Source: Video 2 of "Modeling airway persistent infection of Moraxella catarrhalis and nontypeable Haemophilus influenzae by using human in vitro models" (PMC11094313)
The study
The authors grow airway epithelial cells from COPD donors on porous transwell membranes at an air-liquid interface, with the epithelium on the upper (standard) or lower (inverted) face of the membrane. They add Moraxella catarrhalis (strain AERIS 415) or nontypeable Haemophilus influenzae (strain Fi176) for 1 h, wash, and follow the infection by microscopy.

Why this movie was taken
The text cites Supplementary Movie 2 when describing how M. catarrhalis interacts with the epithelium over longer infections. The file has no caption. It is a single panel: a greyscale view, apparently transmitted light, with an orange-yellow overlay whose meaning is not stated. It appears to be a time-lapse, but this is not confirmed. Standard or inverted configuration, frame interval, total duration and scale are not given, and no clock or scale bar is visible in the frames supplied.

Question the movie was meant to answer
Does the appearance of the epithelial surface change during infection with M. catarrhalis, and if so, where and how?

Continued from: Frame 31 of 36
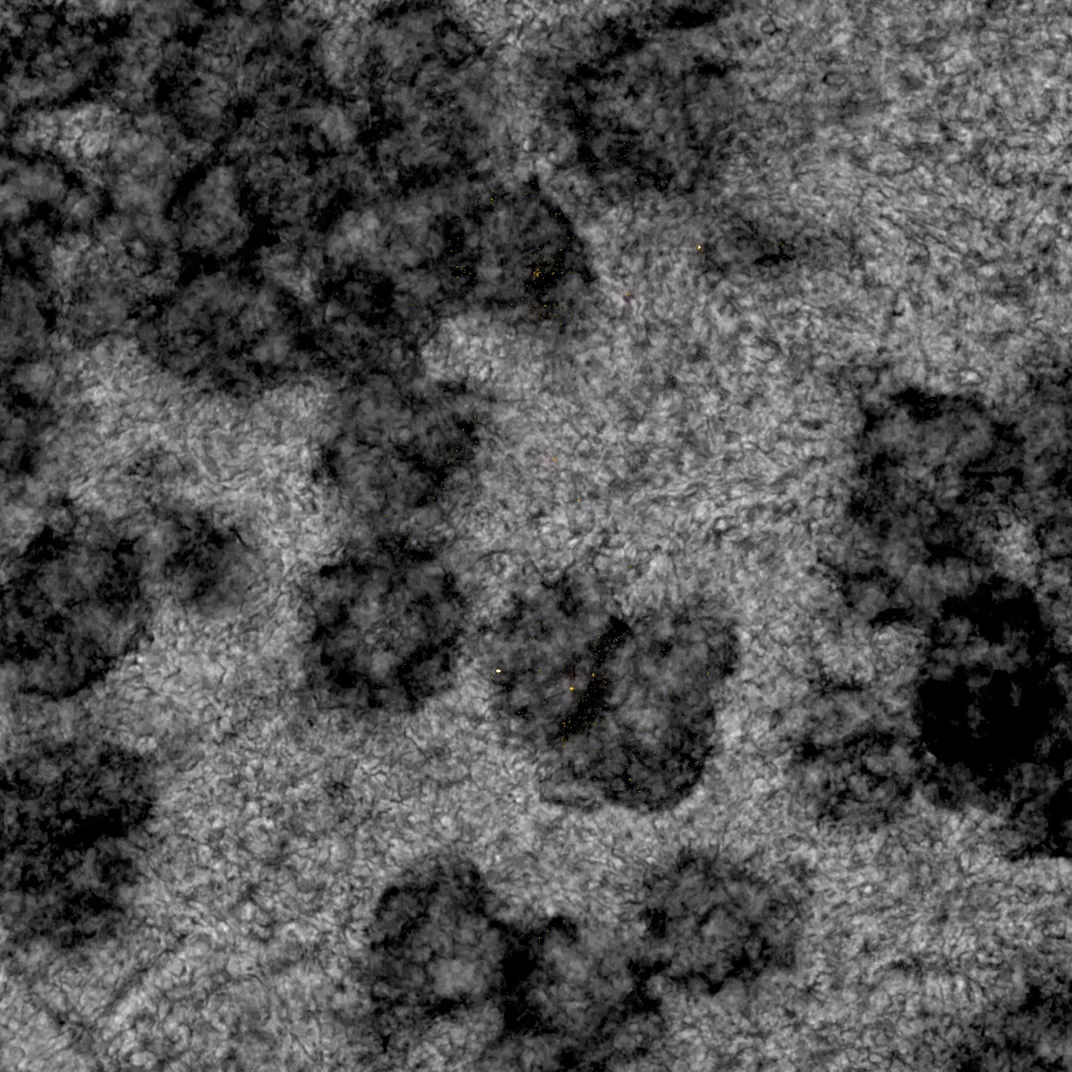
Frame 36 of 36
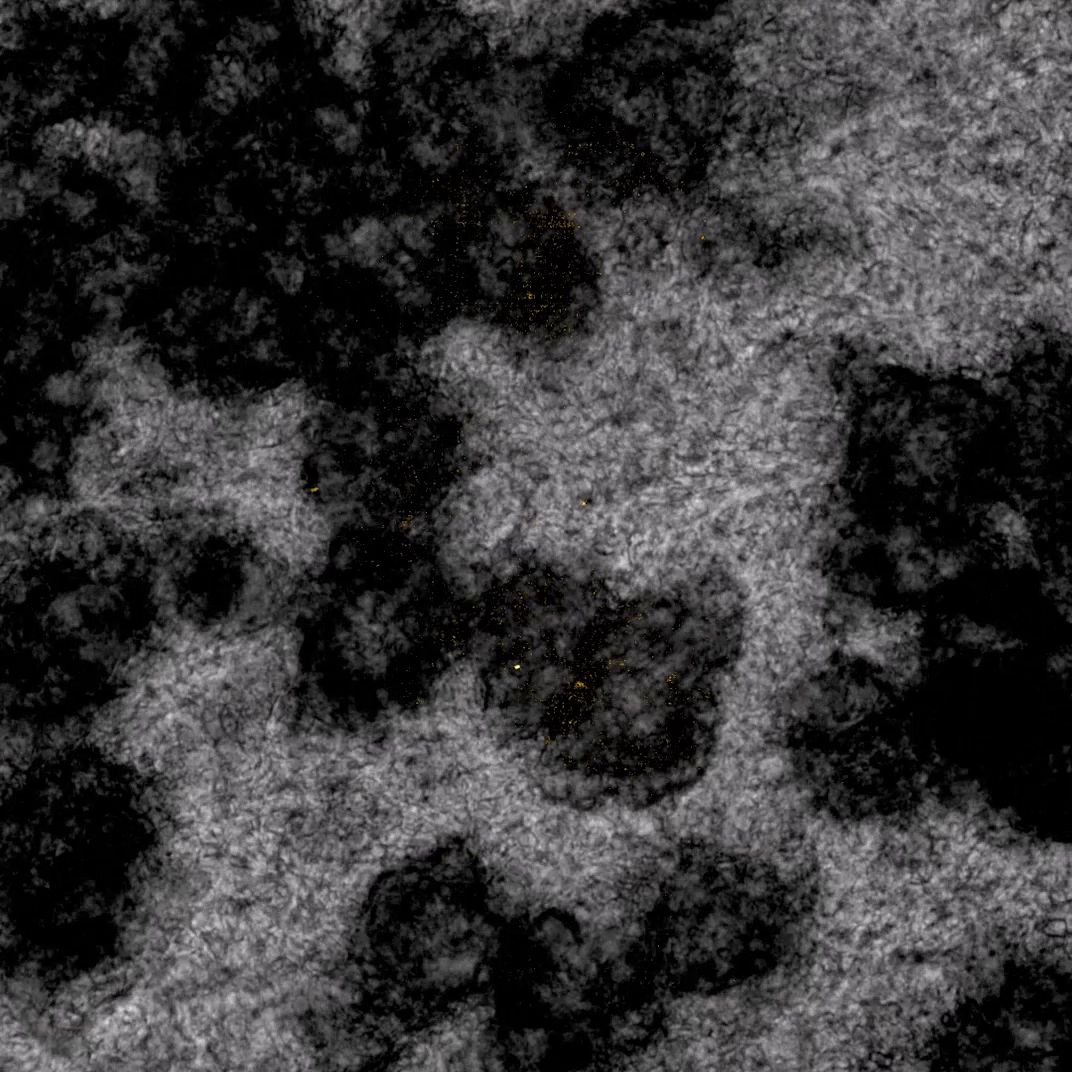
The patches end the movie still gaining density in place, still spreading, and fusing: interiors darken step by step, the group at the edge merges into a largely opaque mass, the central patch becomes bridged to its neighbour, and patches now occupy well over half of the field. No large patch clears, and the small compact body that had faded darkens again. Persistent *M. catarrhalis* colonies thickening into a biofilm-like layer remain my preferred explanation; crowded, swollen or folding epithelium could also block this much light. The darkest areas have reached the bottom of the display range, so their final thickness cannot be compared. The central groove now blends into darkening tissue around it, so it no longer favours buckling.

Between patches the epithelium keeps its fine texture, so no open breach is visible, though barrier function is not measured. This unpatched sheet has itself dimmed gradually, by about a quarter since the start, beginning before any foci; a thickening layer, cloudier fluid or drifting illumination could each cause that.

Faint overlay becomes more widespread in the central patch and the upper patches nearest it, but is absent from the densest mass and from equally dark patches farther from the middle of the field. Detection may therefore be uneven, and the signal, partly grid-like dots, cannot establish bacterial growth or cell death. Without an uninfected control here, infection remains an inferred cause.

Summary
The airway epithelium is a sealed, self-renewing sheet that normally removes bacteria with mucus and cilia, so *M. catarrhalis* must adhere and multiply faster than it is cleared. No clock is shown, so times are frame numbers. The sheet begins continuous and finely textured (frames 1–6). Small dark foci appear and darken in place by frame 11, then most lose their dark look by frame 16, some in the same step, others later. They may be bacterial aggregates or mucus plugs that leave, or material that stays and changes how it bends light. A first small ring is visible by frame 11; from about frames 16–21, rounded, dark-rimmed patches many cells wide develop. Patches cover about 12% of the field at frame 21, 38% at frame 26, 58% at frame 31 and 71% at frame 36, while their interiors darken and merge into nearly opaque masses. The edge mass thins at frames 17–20, then regrows in the same place. No large patch clears after frame 21. This suggests that what looked like clearance was incomplete and gave way to a persistent state. I favour adherent colonies thickening into biofilm-like layers. The companion movie from the same paper, apparently a confocal stack with unstated labels, shows a lobed mass of small round bodies, several cells wide, extending below the surface among epithelial cells, so such colonies could lie partly within the layer. Crowded, swollen or folded epithelium, with or without trapped mucus, could also block the light.

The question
The movie answers this partly. The surface clearly changes, and the large changes are focal: it is uniform in frame 1, carries transient foci in frame 11, rimmed patches in frame 21, consolidated patches in frame 26 and merged opaque masses in frame 36. The unpatched sheet also dims evenly over time by about a quarter, starting before the foci, from a cause the movie cannot identify. Between patches the epithelium keeps its fine texture, and no open breach is visible, though barrier function was not measured; in another air-liquid culture, *M. catarrhalis* alone did not damage the epithelium and raised its electrical resistance (PMC9886879). What the patches consist of remains unresolved, because individual bacteria cannot be seen and the sparse overlay has no stated meaning. Without an uninfected control, infection is a plausible but inferred cause. The configuration and timescale also remain unknown.

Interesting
First, patches return to the sites of early foci. All eleven of the larger foci lie in patches by frame 24, against about four expected from random placement, although the foci had faded in between; other patches arise elsewhere. Residual bacteria or locally altered cells may seed regrowth. I am fairly confident of the pattern, with the caution that several foci sit close together, and unsure of the cause; following fluorescent bacteria through the fading step would test it.

Second, late patches both spread and darken, the darkening being stronger. Within the area they covered at frame 26, brightness relative to the unpatched sheet falls from about 59% to 22% by frame 36, while the area covered grows between one and a half and two times, and the darkest parts reach the display's limit. Bacteria may be layering, or epithelium thickening, perhaps within limits set by neighbouring cilia or mucus. Confocal sections with bacterial, actin, cilia and mucin labels would separate these, and blocking ciliary beating would test confinement.

Third, late overlay is concentrated in the central patch and the upper patches nearest it. It is absent from the densest mass, but also from equally dark patches farther from the middle of the field, while one dark patch near the middle shows very little. Patches may differ in cell death or bacterial state, but weak signal detected best near the field centre is at least as likely. Confidence is low; imaging uninfected and unstained controls, shifting the field, and using independent viability stains would help.

